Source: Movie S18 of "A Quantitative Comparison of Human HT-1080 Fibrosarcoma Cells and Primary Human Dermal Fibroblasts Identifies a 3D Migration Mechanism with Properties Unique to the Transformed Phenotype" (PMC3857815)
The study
The authors compare migration, shape and adhesion of HT-1080 cells (a human tumour-derived fibrosarcoma line) and primary human dermal fibroblasts, in 2D and in 3D. The main 3D matrix is a synthetic PEG hydrogel with RGD adhesion peptides and protease-degradable crosslinks; collagen gels are used as a naturally derived comparison.

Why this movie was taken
It follows HT-1080 cell behaviour during migration in collagen, for comparison with the synthetic gel. Cells were embedded in 1.7 mg/mL rat tail type I collagen with serum-containing medium; gels were normally incubated overnight before imaging. No drug treatment is mentioned. Single greyscale panel, apparently transmitted light with no fluorescent marker (the exact mode, and whether it is one focal plane or a projection, are not stated for this movie). The mottled background is presumably the collagen gel. Label: "HT-1080s Collagen". 53 frames, 15 min apart; printed clock in h:min, 00:00 to 13:00. Scale bar 50 µm.

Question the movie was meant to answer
How do HT-1080 cells in collagen move and change in form over time?

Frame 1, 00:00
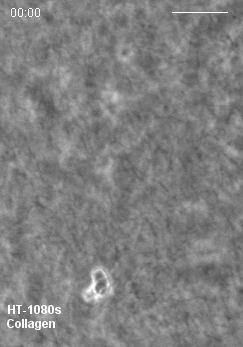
A compact HT-1080 fibrosarcoma cluster sits in a fibrillar collagen I gel, the kind of matrix a tumour cell must cross when it invades connective tissue. These cells can grip fibrils through collagen-binding integrins, push out protrusions with actin, and haul body and stiff nucleus forward with myosin II. Where pores are too tight, HT-1080 cells in other studies cut fibrils with MT1-MMP (MMP-14), or deform body and nucleus when MMPs are blocked [PMC6627020]. Unlike the PEG gel, whose crosslinks must be cleaved before a cell can pass, collagen offers ready-made gaps and fibrils that can be pulled and aligned. The movie asks which form and pace of movement the cells adopt here.

At the start an oblong body roughly 30 µm long, with two dark zones inside it, lies against a smaller, blurrier lobe at its base. The oblong body could be a weakly polarised cell or one in mitosis; the lobe could be its blunt protrusion, a bleb or a touching neighbour, and a single frame cannot decide. Neither has a long, thin extension like a spread fibroblast's. The bright rim is optical contrast at the cell edge, not a molecular signal. The mottled gel shows no obvious fibril alignment toward the cells, so strong traction is not evident yet.

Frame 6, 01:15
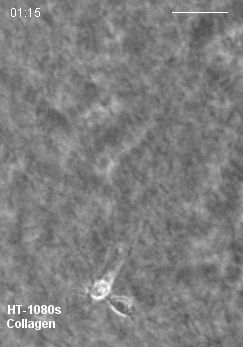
An HT-1080 cell has most likely just divided, and its progeny are switching from mitotic rounding to invasive spreading. Within 15 minutes the oblong body resolves into two round bodies joined at a narrow waist, as expected when an actomyosin ring completes cytokinesis. Without a DNA marker, two touching cells pulling apart remains possible. The blurrier lobe stays beside them at 00:15 and by 00:30 a third body lies between the two round ones, so it is probably a neighbour at a slightly different depth rather than a protrusion of the dividing cell.

From about 00:30 a thin process grows away from the cluster, reaching roughly 60 µm by 01:15 with a second, shorter branch beside it. Meanwhile one cell becomes spindle-shaped and moves off the opposite way. Reattachment to collagen through integrins, with actin-driven protrusion, probably underlies this rapid change. From 00:45 only one bright, rounded body remains at the junction; whether it owns the long process, or a second daughter lies hidden there, is unclear.

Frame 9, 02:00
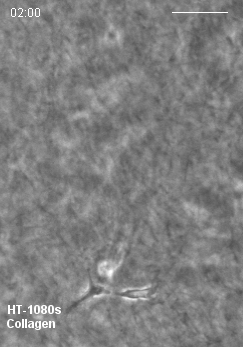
The cluster now resolves into three HT-1080 cells, so the long process most likely belongs to a third cell rather than to the rounded body that seemed to own it. Two cells point away from each other with narrow tails meeting near the former waist, as daughters spreading in opposite directions would. One loses its rounded form by 01:30, shows a fine spike by 01:45, and by 02:00 sends a roughly 30 µm pseudopod outward. The other lengthens to about 40 µm, with a forked front and tapered rear.

The third cell's material shifts into its process by 01:30. A rounded body then sits above the junction, and its trailing strand disappears by 02:00, consistent with rear release by myosin contraction, though the strand may have left focus. Its front also looks shorter, so it is probably re-rounding rather than steadily advancing. Polarised protrusion and tapered tails favour mesenchymal movement along collagen, but adhesions and proteolysis are not visible.

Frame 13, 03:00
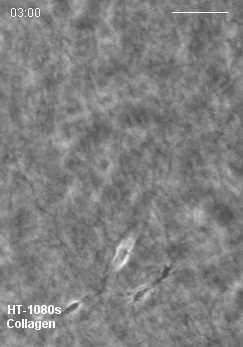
The three HT-1080 cells are dispersing from their shared junction, each along its own axis, by extending a front and then letting go behind. The two putative daughters stay linked by a thin strand at 02:15 and 02:30, either a stretched cytokinetic bridge or overlapping tails. It parts by 02:45, and the forked-front cell's remaining tail is gone by 03:00. That cell has meanwhile turned, sending a narrow pseudopod obliquely outward that ends in a small fork, probably actin-driven probing along fibrils. Its sister moves about 25 µm away and becomes compact, though the label hides its front.

The third cell stays rounded until 02:30, then becomes a spindle and advances along the direction of its original process. Its re-rounding was therefore a pause rather than lost polarity. A thin line connects it back to the junction, either a retraction fibre or collagen pulled taut. Myosin contraction combined with adhesion turnover would explain these releases, but neither is visible here.

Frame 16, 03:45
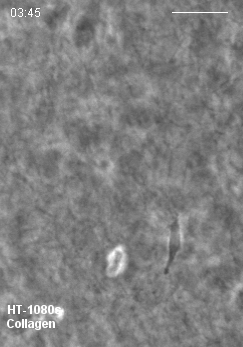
The HT-1080 cell with the forked front completes a mesenchymal-type step and a turn. At 03:15 its front broadens and splays into two branches, one nearly perpendicular to the cell's old path, while the trailing end becomes blunt. By 03:30 the rear has pulled forward by roughly 15 µm, and by 03:45 the fork has given way to a single spindle on the new heading, its widest part now toward the front. The front gains roughly 45 µm in 45 minutes. Probably competing actin protrusions sampled different fibrils, one kept its adhesions, and myosin pulled the body and rear after it.

The third cell does the opposite: it loses its leading process, becomes a compact, bright-rimmed oval about 30 by 17 µm and slips about 10 µm back toward the junction. The thin lines at both its ends fade together by 03:30, consistent with adhesion release and relaxing collagen. Loss of both ends at once fits rounding up, either for division or after losing grip, better than a simple turn; a focus shift could contribute. The far daughter moves farther out and looks compact, mostly behind the label.

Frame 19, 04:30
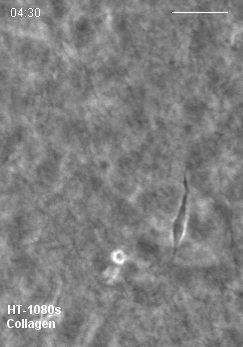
The third HT-1080 cell divides: its compact, oblong body becomes two round cells, each roughly 12-14 µm across, between 03:45 and 04:00. Its loss of thin end strands half an hour earlier was therefore probably mitotic rounding. The daughters stay paired and round at 04:15. By 04:30 one remains round while the other becomes dim and irregular, perhaps beginning to respread, although a focus shift could also explain this.

Meanwhile the spindle-shaped cell extends its leading process before its body follows. Its front becomes a thin pseudopod by 04:15 and ends about 35 µm ahead by 04:30, while the widest part, probably holding the nucleus, advances only about 10 µm. The rear holds until 04:15, then shortens. The kinked tip probably follows the fibrils, with actin pushing, integrins gripping and myosin tension releasing the tail. The far daughter's compact, bright form gives way to a faint streak, so it has either elongated or left focus.

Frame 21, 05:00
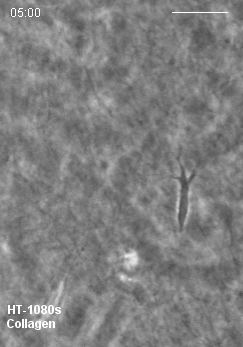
The spindle-shaped HT-1080 cell completes another front-first step and reopens its single leading process into several competing protrusions. Until 04:45 the tip barely advances. Instead the cell body thickens into the process and the tip splits into short prongs, while the tail holds. By 05:00 three thin branches spread from the front, one nearly sideways, and the longest reaches about 15-20 µm farther. The tail shortens by a similar distance, so the cell stays about 70 µm long. Actin-driven branches are probably testing different fibrils while myosin contraction frees the rear. This repeats the earlier fork, although no branch has yet won.

The newly divided pair shows no secure respreading an hour after separating. The round daughter's ring-like outline blurs, it shifts about 10 µm and fine spikes appear at its edge, while its sister looks like a narrow streak; both changes could come from defocus, so their attachment is uncertain. The streak near the label is sharper, favouring an elongated far daughter over one that has simply left focus.

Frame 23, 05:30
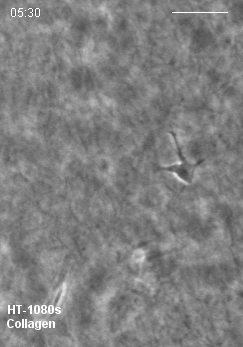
The spindle-shaped HT-1080 cell collapses its long body into its branched front, so this is the contractile half of its step. Its rear advances about 25 µm by 05:15, ending in a blunt knob, then another 15 µm or so by 05:30, while the leading tip gains only about 20 µm in all. The cell becomes a compact triangle with three arms: the forward branch lengthens, one sideways branch grows, and the opposite branch holds its tip nearly still from 05:15 as the body draws closer. That fixed tip suggests adhesion to collagen, with myosin probably pulling body and nucleus against several gripped branches after the rear lets go. No direction has yet won, and the cell has lost its single front-rear axis.

Of the recently divided pair, the rounder daughter again shows a compact, ring-like outline, now with a faint strand, so it has not yet respread. Its sister extends an angled streak by 05:15 that remains blurred. The far daughter stays elongated and nearly stationary.

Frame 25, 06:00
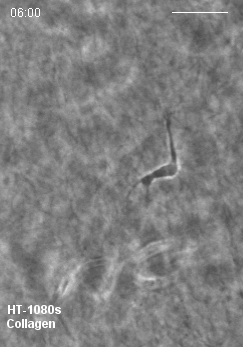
The triarmed HT-1080 cell begins to resolve its competition between protrusions by withdrawing one arm and moving its body into another. The short arm whose tip had held still is gone by 05:45, so any grip there was temporary. The body then shifts about 20 µm into the sideways arm, whose front bends sharply by 05:45 and bears two fine prongs by 06:00. Myosin contraction probably drives the bulk, including the nucleus, along this path. Yet the other long arm still gains about 9 µm per frame, reaching roughly 45 µm, so the cell is now L-shaped with two rival ends. It could still become a new tail.

The recently divided pair now shows more convincing respreading, about two hours after separating: the rounder daughter stretches by 05:45 and becomes a band roughly 35 µm long by 06:00. Its sister is harder to assign among blurred streaks. The far daughter shifts slightly toward the pair and appears to send out a thin, curved process, though defocus fringes may exaggerate these lengths.

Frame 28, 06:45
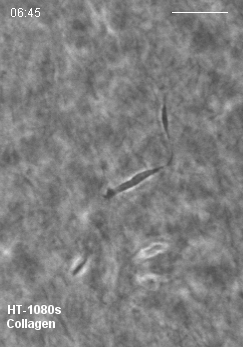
The L-shaped HT-1080 cell settles its tug-of-war by moving its body away from the long rival arm, which pinches off as a separate piece. That arm reaches about 55 µm by 06:15, but by 06:30 its contents have gathered into a slim spindle joined to the body by a thin thread. By 06:45 the spindle, about 35 µm long and only 4-5 µm wide, lies beyond a gap, with the cell's curved tail still pointing at it. Strong grip at both ends probably let opposing actomyosin forces stretch and thin the neck. The spindle is probably an anucleate fragment: it grew out of this cell's own front since 05:00, no mitotic rounding preceded the split, and if both are roughly cylindrical it holds only about a third of the main body's volume. A tether too thin to see could remain; in the same study's PEG gel a similar thinned arm was drawn back into its cell.

The main body loses its side prongs by 06:30 and advances its front about 35 µm overall, restoring a single axis.

The far daughter shifts about 20 µm, mostly after 06:15, as a short rod. Its curved process vanishes, so it was either retracted or a defocus fringe. Of the recent pair, one cell stays oblong; the compact body beneath it may be its sister.

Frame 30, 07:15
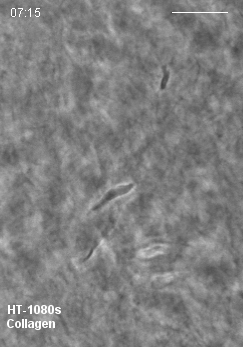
The detached spindle behaves as an independent motile unit, with a front and rear of its own. It keeps moving away from the main HT-1080 cell, by about 12 µm and then more than 20 µm per frame, while shortening from about 35 to 20 µm. Elastic recoil should slow with time, so this acceleration favours active actin protrusion and myosin-driven rear retraction. Movement alone does not show that it has a nucleus. In the same study's PEG gel, an HT-1080 cell split into two motile bodies and DNA staining found a nucleus in only one, an "independent motile microplast". This spindle's small size and origin from one arm fit that. Enucleation studies do find that cells need a nucleus for proper 3D migration [PMC7500557], so only a DNA marker would settle it.

The main cell now completes rear release. Its hooked tail straightens and shortens by 07:00, then retracts nearly 30 µm into a blunt end by 07:15, while its tapered front gains about 17 µm. No bridge to the spindle remains visible.

The far daughter shifts about 15 µm toward the main cell, apparently with a thin leading process. Of the recent pair, the oblong cell barely moves; its neighbour shifts slightly and looks more elongated, though blurred.

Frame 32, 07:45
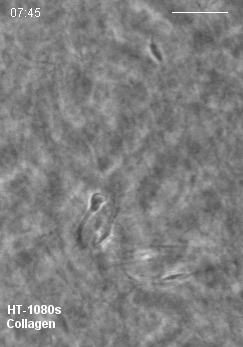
The main HT-1080 cell takes another front-first step, with its nucleus probably lagging behind. Its leading process bends and extends about 25 µm by 07:30, then slows. By 07:45 the body is gathered into a roughly 12 µm bulb trailing a thin, curved process, while the rear draws in about 30 µm overall. Myosin is probably pulling the bulk into a path narrow enough to slow the nucleus, though neither pore size nor nucleus is visible. Early rounding before division is possible, but the long process argues against it.

The far daughter's leading process becomes clearer and its rear advances about 15-20 µm, so the two cells pass in opposite directions without visible recoil.

The small detached unit briefly forks at 07:30 as it slows, then moves nearly 20 µm along one branch, strengthening the case for active migration.

Of the recent pair, the lower cell is now a sharp spindle with fine end processes, good evidence of respreading. Faint straight lines flank its neighbour: processes, tensed collagen or defocus fringes.

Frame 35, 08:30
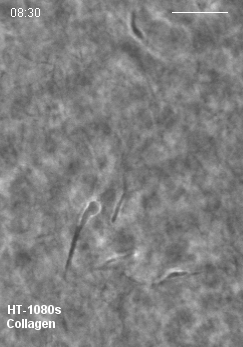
The main HT-1080 cell is in the extending half of another step: its leading process advances steadily while its bulky rear lags. The tip gains about 10 µm per frame as the bulb shifts only about 8 µm overall, stretching the cell from roughly 50 to 70 µm. By 08:30 the bulb tapers smoothly into a straighter process, so contents are probably being drawn forward by myosin while the nucleus still resists. Continued elongation weakens the pre-mitotic rounding idea.

The far daughter gathers into a compact body at 08:00, re-elongates by 08:15, then releases its rear, which jumps about 20 µm toward its thin front. It passes beside the bulb without visible recoil.

The detached unit forks again at 08:00, resolves into one spindle and travels nearly 30 µm overall. It therefore still protrudes, chooses and retracts by itself nearly two hours after separating, while staying only about 4-5 µm wide, as a self-powered fragment could.

Of the recent pair, the blurred upper cell becomes a sharper streak about 20-25 µm nearer the main cell by 08:30, as its flanking lines vanish. Migration with tension release or a focus change could explain this. Its sister stays an anchored spindle.

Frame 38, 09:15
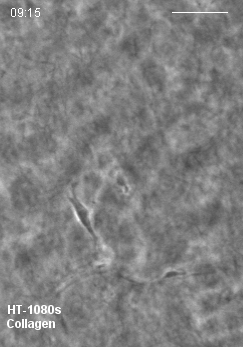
The main HT-1080 cell abandons its long leading process and repolarises along a new axis. By 08:45 that process thins while its tip holds, and a short spike emerges at the neck. By 09:00 the bulk has left the bulb, forming a four-armed body with the old front and rear reduced to thin arms. By 09:15 one opposed pair of arms dominates, giving a roughly 45 µm spindle. Competing actin protrusions and myosin contraction probably reset polarity; if the nucleus was in the bulb, it has now been pulled free. My earlier reading of steady forward transport was therefore incomplete.

The far daughter bends sharply around a kink, perhaps following fibrils, then draws its rear in by about 25-30 µm and becomes compact. The detached unit keeps migrating out of view, leaving its identity unresolved.

Of the recent pair, the upper cell moves roughly 10-15 µm toward the main cell's new tip before blurring; contact is uncertain. Its sister stays anchored between long, thin processes.

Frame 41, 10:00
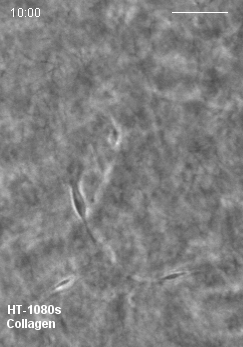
The main HT-1080 cell tests both ends of its new axis without committing to either, so its body creeps only about 12-15 µm in 45 minutes. By 09:30 both tips have thinned and stretched the cell to roughly 95 µm. By 09:45 both are short again, at about 45-50 µm. By 10:00 the upper end is broad and split, and the lower process is regrowing.

At 09:30 the lower tip appears to meet the recent pair's upper cell. By 09:45 the two have separated, and that cell is a compact spindle about 30 µm back. Contact-triggered retraction is possible, but the cells may lie at different depths, and the regrowing process argues against lasting repulsion.

The far daughter is clearly motile: it extends a curved front by 09:45, and its body then jumps about 25 µm along it. A straight band persists between it and the main cell, perhaps aligned collagen or a migration track. The anchored sister barely moves.

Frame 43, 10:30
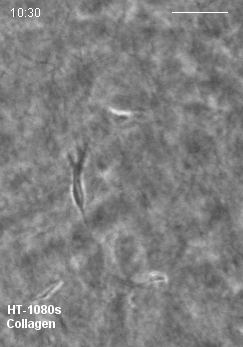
The main HT-1080 cell now commits to its upper end, ending the two-ended standoff. By 10:15 that end has split into two prongs while the lower tail still holds its tip. By 10:30 the tail draws in by roughly 15 µm, the body has crept up by a similar distance, and the previously shorter prong has overtaken its rival. Protrusion before rear release suggests that actin-driven branches grip fibrils before myosin pulls the tail free.

The long-anchored sister of the recent pair finally lets go. One end process shortens by 10:15 and is gone by 10:30, leaving a blunt rear as the body shifts about 15 µm toward its remaining process. Its partner migrates about 15 µm farther from the main cell.

The far daughter advances, forms two arms at 10:15, then keeps one, turning sharply into a spindle. The straight band near the main cell fades as these cells move, so it is unlikely to be a lasting migration track; relaxing collagen or defocus fits better.

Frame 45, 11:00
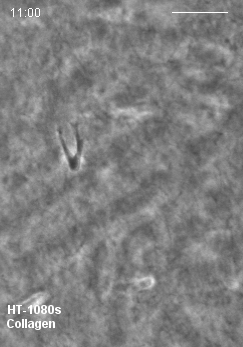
The main HT-1080 cell releases its rear and pulls its bulk into its forked front, confirming travel toward the split end. The tail tip jumps forward about 30 µm by 10:45, leaving a blunt stump, then slows to nearly 20 µm in the next frame. The prong tips gain only about 15-25 µm, mostly early, so the cell shortens from roughly 75 to 40 µm. Myosin is probably drawing the body up against two collagen-gripping arms once rear adhesions fail. One prong briefly sprouts a side branch, lost by 11:00. Both arms end nearly level with the body packed into their crotch, so the cell has chosen an axis but not a branch; the nucleus probably sits at the fork.

The formerly anchored sister continues slowly, its blunt rear advancing about 10 µm behind a thin leading process as its body rounds. Its partner slips about 12 µm farther away, partly behind the label. The far daughter blurs into a faint streak, so its movement cannot be judged.

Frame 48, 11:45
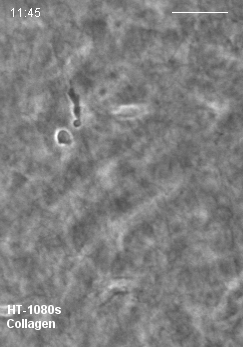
The main HT-1080 cell fails to choose a branch and instead divides its contents between both arms. By 11:15 its crotch widens into a U, as one arm gains about 7 µm and the rear slows. By 11:30 two parallel teardrops, about 35 and 45 µm long, lie across a gap, each with a thin front and bulky rear. Opposing actomyosin pull against firmly gripped fibrils probably thinned the bridge. The body is continuous through the U and never rounds, so this is probably traction-driven fission of one cell rather than ordinary mitosis or two cells parting. In the same study's PEG gel an HT-1080 cell split along two front arms in this way, and DNA staining found a nucleus in only one body. Here the bulky rears look alike, so which piece holds the nucleus, or whether the cell was binucleate, cannot be told.

The pieces then diverge. One advances about 20 µm by 11:45, trailing a bleb-like rear bead, perhaps left from the broken bridge. The other withdraws its front and rounds near its old rear, probably after losing front adhesion.

The formerly anchored sister re-elongates by 11:15, then blurs. Its partner passes behind the label. The far daughter sharpens into a nearly stationary spindle.

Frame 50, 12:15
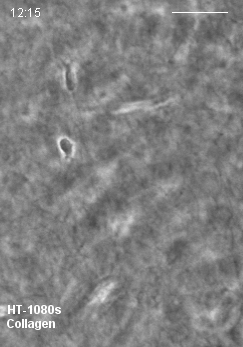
The two bodies from the split now behave differently: one keeps crawling away while the other stays compact and only drifts. The advancing one contracts its rear faster than it extends its front: the tail moves up about 14 µm by 12:00 and nearly 20 µm more by 12:15, shortening the piece from about 40 to 27 µm. Its rear bead merges back into the body by 12:00, so it was a transient lobe or bleb rather than a shed fragment.

The other body tapers away from its partner by 12:00, then shifts about 9 µm in all and shows a tiny protrusion at that end. This may be an attempt to repolarise after losing its front, but no process grows and the shift is less than its own width, so migration is not shown. One body crawling does not mean both are whole cells: a motile fragment would look the same, and their nuclei remain unseen.

The neighbouring spindle, probably the far daughter, keeps its near end fixed while extending a thin process, growing from about 33 to 60 µm, mostly after 12:00. The blurred cell farther away, probably the formerly anchored sister, reorients obliquely and shifts roughly 15 µm.

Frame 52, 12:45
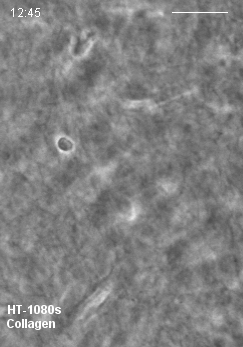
The advancing body from the split releases its rear and reopens its front, starting another mesenchymal step. Its rear moves about 20 µm by 12:30 as the piece turns obliquely and broadens, then about 10 µm more. By 12:45 two arms diverge from a blunt rear, the forking its parent body repeatedly showed. Actin protrusions are probably sampling different fibrils again, with no winner yet.

The other body loses its tiny protrusion by 12:30, slips back about 3 µm and becomes nearly a perfect circle, about 14 µm across, so its attempt to repolarise, if it was one, has lapsed. Loss of adhesion and polarity after the split is the simplest reading: in the same study's PEG gel, one body of a split HT-1080 cell also stayed compact while the other crawled away. Mitotic rounding cannot be excluded without a DNA marker.

The far daughter extends its thin process about 14 µm by 12:30, then slows while its rear advances and its bulk gathers at the narrow neck. The nucleus probably limits entry there. The formerly anchored sister stretches to about 40 µm, though its blur makes the length uncertain.

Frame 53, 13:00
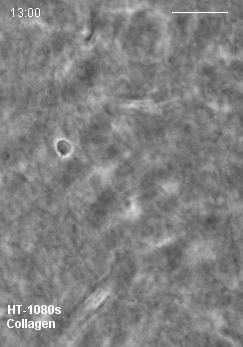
The advancing body from the split settles its latest branch choice. One arm disappears while its bulk moves into the other, leaving a narrow, curved form roughly 28 µm long, and the rear moves up about 15 µm. Actin protrusion probably persisted in the better-gripped arm while myosin pulled in the rear, the fork-then-choose pattern seen earlier.

Its former partner stays round at about 14 µm and shifts only about 3 µm. It has been compact for 75 minutes without dividing, whereas the third cell went from compact to two daughters in about 30 minutes. That weakens mitotic rounding and favours lost polarity, though it does not exclude division later. The far daughter's thin process looks about 15 µm shorter without the body entering it, suggesting failed extension, although blur could hide the tip. The formerly anchored sister's visible body also shortens, but defocus prevents a firm reading. A faint new streak nearby may be another cell entering focus.

Across 13 hours, these cells mostly migrate mesenchymally, in elongated, stop-start steps with frequent turns and occasional rounding, and one of them twice leaves behind a piece that crawls by itself. How much proteolysis contributes is not visible.

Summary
HT-1080 cells cross collagen probably by pushing actin protrusions along fibrils, gripping through integrins and pulling body and rear forward with myosin. The movie shows the shape changes, not these molecules. A compact cluster resolves into three cells by 02:00, probably including two new daughters, which disperse by 03:00. The third cell rounds and divides between 03:45 and 04:00; one of its daughters respreads after about two hours, the other by about 07:45.

The most visible cell alternates extension and rear release. It forks at 03:15 and again at 05:00, becomes three-armed by 05:30, and by 06:45 one arm has pinched off as a slim, motile spindle, probably an anucleate fragment. The cell's body lags as a bulb from 07:45 to 08:30, then repolarises along a new axis by 09:15. After testing both ends until 10:00, it advances behind a split front. By 11:30 it has split along both arms into two bodies. One keeps migrating; the other stays compact from 11:45, nearly circular from 12:30, and has not divided by 13:00.

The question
The movie answers this partly. The form of migration is clear: mostly elongated, mesenchymal-type movement in stop-start steps, with branching, rear release and sharp turns (03:15-03:45, 05:00-06:00, 10:15-11:00). Rounding is intermittent and sometimes accompanies division (03:45-04:00), so round cells need not be amoeboid. Front tips or bodies often shift about 10-25 µm per 15-minute frame, but pauses and reversals hold the main cell's net progress to roughly 10-50 µm per hour.

A few cells in one field, with ambiguous identities and defocus, cannot give population speed or persistence. The movie shows neither adhesions nor proteolysis, and it contains no PEG gel or fibroblasts for comparison.

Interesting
1. One cell twice separates into motile bodies without mitotic rounding (06:15-06:45, 11:15-11:30). Traction-driven shedding of an anucleate fragment (an "independent motile microplast") is the likeliest reading: both pieces grew from arms of one continuous cell, and the same study's PEG-gel movie shows a similar split in which DNA staining found a nucleus in only one body. I am confident of the separations and moderately so of the first fragment, which has about a third of the main body's estimated volume; the second split is nearly equal and harder to assign. Enucleation studies find that cells need a nucleus for proper 3D migration [PMC7500557], so a nuclear and membrane label in 3D is needed.

2. Forked fronts have two outcomes. Some resolve into one direction (03:15-03:45, 12:45-13:00); others keep two strong arms and the cell splits (05:00-06:45, 10:45-11:30). This suggests that competition between protrusions steers the cell, and that fission follows when neither arm lets go. The pattern is clear; selection by fibril grip is a guess. Imaging fibrils, actin and adhesions together, with and without integrin-blocking antibody or myosin inhibition, would test it.

3. A bulky body lags behind a long process (07:45-08:30) before the cell repolarises by 09:15. A nucleus stuck at a narrow pore could redirect the cell: in other collagen gels, HT-1080 cells move in speed bursts as the nucleus deforms and recoils through small pores [PMC6627020]. My confidence is low to moderate, because neither nucleus nor pore is visible. A nuclear label, altered pore size, lamin A depletion and MT1-MMP inhibition would test this.

